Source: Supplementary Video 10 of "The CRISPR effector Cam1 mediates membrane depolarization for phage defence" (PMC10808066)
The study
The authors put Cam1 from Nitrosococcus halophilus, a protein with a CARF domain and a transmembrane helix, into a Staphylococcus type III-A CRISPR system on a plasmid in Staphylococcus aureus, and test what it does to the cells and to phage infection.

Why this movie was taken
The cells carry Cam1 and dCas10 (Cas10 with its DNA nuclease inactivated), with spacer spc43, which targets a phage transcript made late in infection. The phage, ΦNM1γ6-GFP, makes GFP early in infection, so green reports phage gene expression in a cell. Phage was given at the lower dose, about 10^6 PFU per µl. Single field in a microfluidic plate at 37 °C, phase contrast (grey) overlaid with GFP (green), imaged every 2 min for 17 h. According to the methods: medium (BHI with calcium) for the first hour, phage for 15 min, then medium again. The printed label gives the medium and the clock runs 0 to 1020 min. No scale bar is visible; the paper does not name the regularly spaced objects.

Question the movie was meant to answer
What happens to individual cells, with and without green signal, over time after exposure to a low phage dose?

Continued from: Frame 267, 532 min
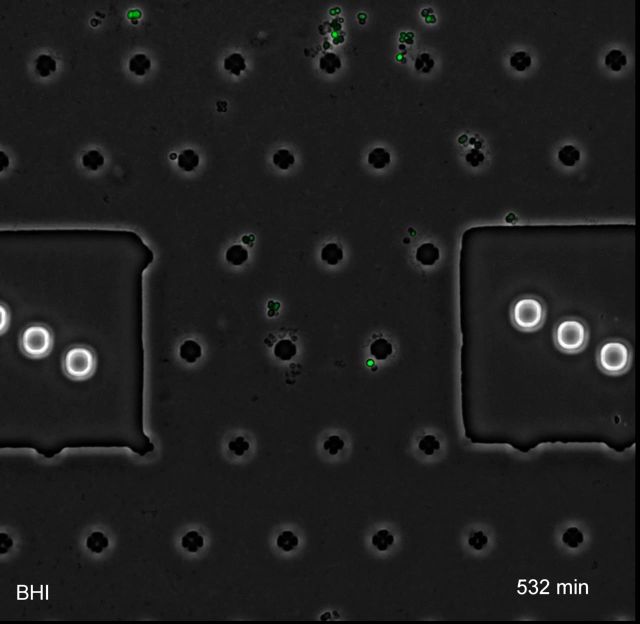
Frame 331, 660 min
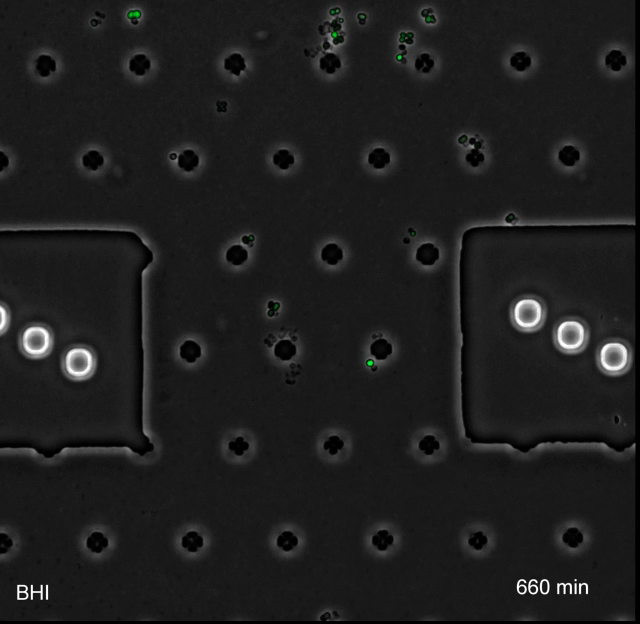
The arrested, infected cells still fail one at a time, so I was wrong at 524 min that the deaths had probably run their course. In the tetrad above the central support, one of the three remaining dim cells loses its GFP within about two minutes near 639 min and is left as a dark, compact body. One attached sister keeps most of the group's remaining signal and the other stays faintly lit; the fourth cell has been a pale remnant since about 160 min. The group up and to its left fades without any sudden loss, its one brighter cell simply outlasting its neighbour.

Abrupt loss in one sister argues against bleaching and fits delayed membrane failure with the wall left largely in place. After more than nine hours without growth, this could be slow decay of a cell de-energised by Cam1, late phage damage, or autolysis of a dying cell.

The late-lit cell stays bright and undivided almost eight hours after switching on. Across two hours in rich medium, no cell clearly multiplies or newly expresses GFP, so there is still no recovery or visible phage spread.

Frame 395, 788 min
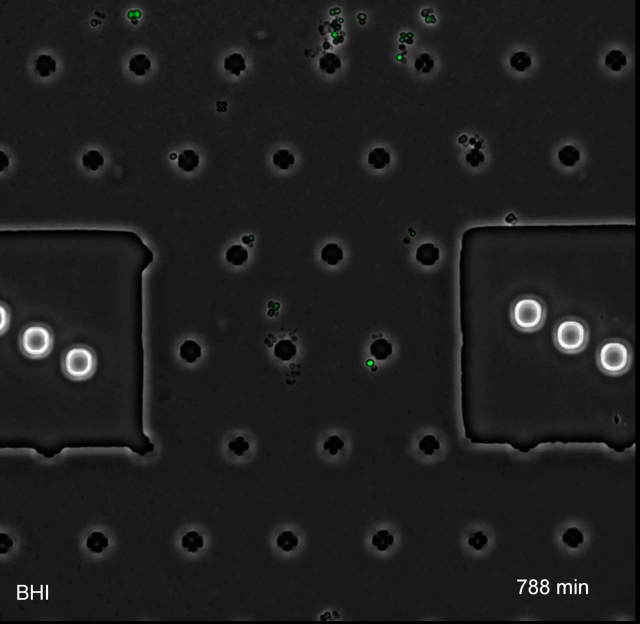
The infected population remains arrested, while one of its damaged members slowly deteriorates. Over 128 minutes, more than two divisions at the pace seen before phage, no cell clearly divides or switches on GFP, so there is still no recovery or visible phage spread. The clearest change is in the tetrad above the central support. The cell that lost its GFP near 639 min stays dark and compact until about 720 min, then pales; its brightest sister keeps its GFP, and the other remains dark and compact. This suggests that a failing cell can lose GFP first and other contents an hour or more later, as its envelope becomes leakier, perhaps through autolysis or late phage damage. The isolated tetrad below the upper supports, dead since about 154 min, stays compact, so this second step is not universal.

The late-lit cell is still bright about ten hours after switching on. Lasting retention of GFP beside failing cells shows that arrest does not itself require a protein-sized breach. Cam1-driven depolarisation would fit, but so would a stalled infection.

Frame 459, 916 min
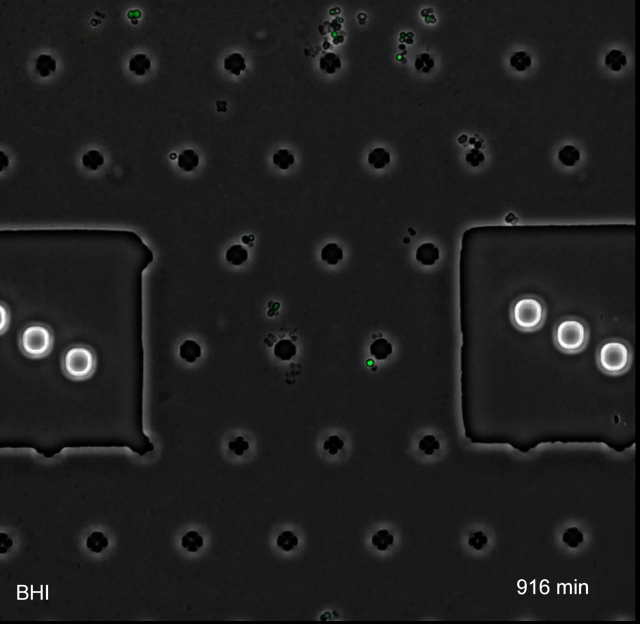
The arrested population is still losing members one by one. The survivor near the right-hand wall, which outlived its sister by more than twelve hours, loses the last of its faint GFP between about 884 and 900 min and remains as a compact, phase-dark body beside the two that went dark by 176 min. Its signal had been fading for hours, so this could be a final small leak through a failing envelope or the end of slow decay; the retained dark body argues against complete lysis. Other dim cells, including those left of the support in the upper right, also fade further.

The late-lit cell is still bright and undivided about 12 hours after switching on, so it has kept a protein-tight envelope without resuming growth. In the group cut off by the lower edge, faint green signal appears from about 840 min. This group was already infected, lit at 112 min and mostly dark by about 154 min, so a new infection is unlikely; autofluorescence of a dying cell or residual expression is possible. No cell visibly multiplies over 128 minutes, so arrest looks lasting. That suits Cam1-driven dormancy or death, but a failed infection still cannot be excluded.

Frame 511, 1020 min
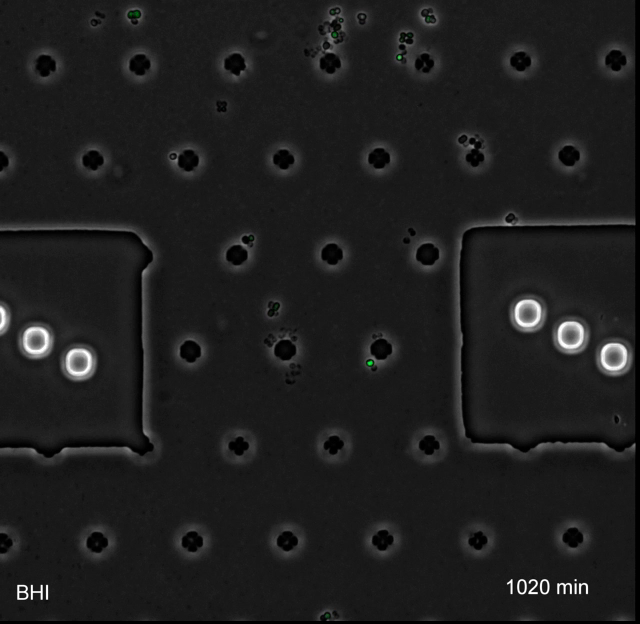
The infected population ends the 17 hours still arrested, but not free of late deaths. In the large upper cluster, two adjoining dim cells lose their last GFP after about 980 min and within some 20 to 30 minutes collapse from dark, compact bodies into pale, irregular remnants. So cells that stayed dense for over 14 hours can still rupture, by autolysis or late phage damage. Elsewhere no cell clearly divides. Most dim survivors lose a further 40 to 50% of their signal, as expected if a leftover pool is eroding with little or no synthesis to replace it, whereas the late-lit cell loses under 10% and is still bright nearly 14 hours after switching on; this does not show that it is alive. Only the faint cell at the lower edge brightens.

For this field, infection led either to early GFP loss, with lysis or a compact body left behind, or to lasting arrest with slow, scattered failure. GFP-negative cells did not grow out: the one that clearly grew, top left, was later infected, and others may have been infected without visible GFP. Cam1-driven membrane depolarisation after late-transcript sensing could explain the arrest, but separating it from stalled infection needs cells lacking Cam1 or a membrane-potential dye.

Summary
In this system, a type III-A complex carrying spc43 senses a late phage transcript. dCas10 should then make cyclic oligoadenylates that bind Cam1's CARF domain; later work describes Cam1 as a cA4-activated effector that depolarises the membrane (PMC12642688). GFP reports early phage expression, not Cam1 activity.

The cocci grew unevenly in BHI, and phage flowed from 60 to 74 min. GFP was absent at 80 min, first visible at 82 min and present in most groups by 96 min. From about 120 min, infected cells lost GFP abruptly; some became pale remnants, others compact, phase-dark bodies. Most abrupt losses came before about 325 min.

The remaining infected cells stayed undivided while their GFP faded over hours, part of the fading being shared across the field and so probably imaging. Scattered cells failed later, near 639 min in the tetrad above the central support and after 980 min in the large upper cluster. No infected cell visibly resumed growth by 1020 min. Phage lysis probably explains the early pale remnants. Cam1-driven membrane dysfunction could explain the arrest, but so could stalled infection.

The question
The movie answers this partly. GFP-positive cells either lost their signal early or persisted without dividing: at 268 min remnants lie beside lit survivors, and from 448 to 1020 min no survivor divides while most dim and a few fail. This is clear for the field.

The fate of cells without GFP is less clear. So many cells became infected that few remained dark. One top-left cell widened by about a third without GFP between 130 and 220 min, then lit near 230 min, so an uninfected cell could grow before late infection. The lone coccus beside a support at left never lit or divided, even before phage, and may have been dead from the start. The movie therefore cannot test whether arrest protects neighbours. Nor can it assign arrest to Cam1: in the study's recording of cells without a phage-targeting spacer, at ten times the dose, infected cells also first lost GFP at about two hours and some stayed bright and undivided for hours. With a related membrane effector, infected cells stopped dividing and uninfected ones then grew, whereas without it infected cells lysed (PMC12715507).

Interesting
First, dead cells take two forms, pale remnants and lasting compact bodies, and a compact body can turn pale later, as in the tetrad after 720 min. The compact form could reflect membrane failure with the wall largely kept. I am confident of the difference, less so of its cause. Propidium iodide and a membrane-potential dye, with and without Cam1 and with an endolysin-mutant phage, would test it.

Second, the cell below the support right of centre lit from about 182 min and stayed bright to 1020 min beside a sister that lost its GFP at 186 min. Its envelope stays closed to protein, but it may be dead. Sister fates could depend on phage number or signalling strength; this is one example. Labelled phage genomes, a potential dye and regrowth after sorting would test this.

Third, a group at the lower edge, lit at 112 min and dark by 268 min, regains faint signal from about 840 min that rises to the end while most survivors dim. It could be residual expression or autofluorescence of a dying cell; a new infection is less likely. I am unsure, because the group is partly out of view. A GFP-free phage and a wider field would help.

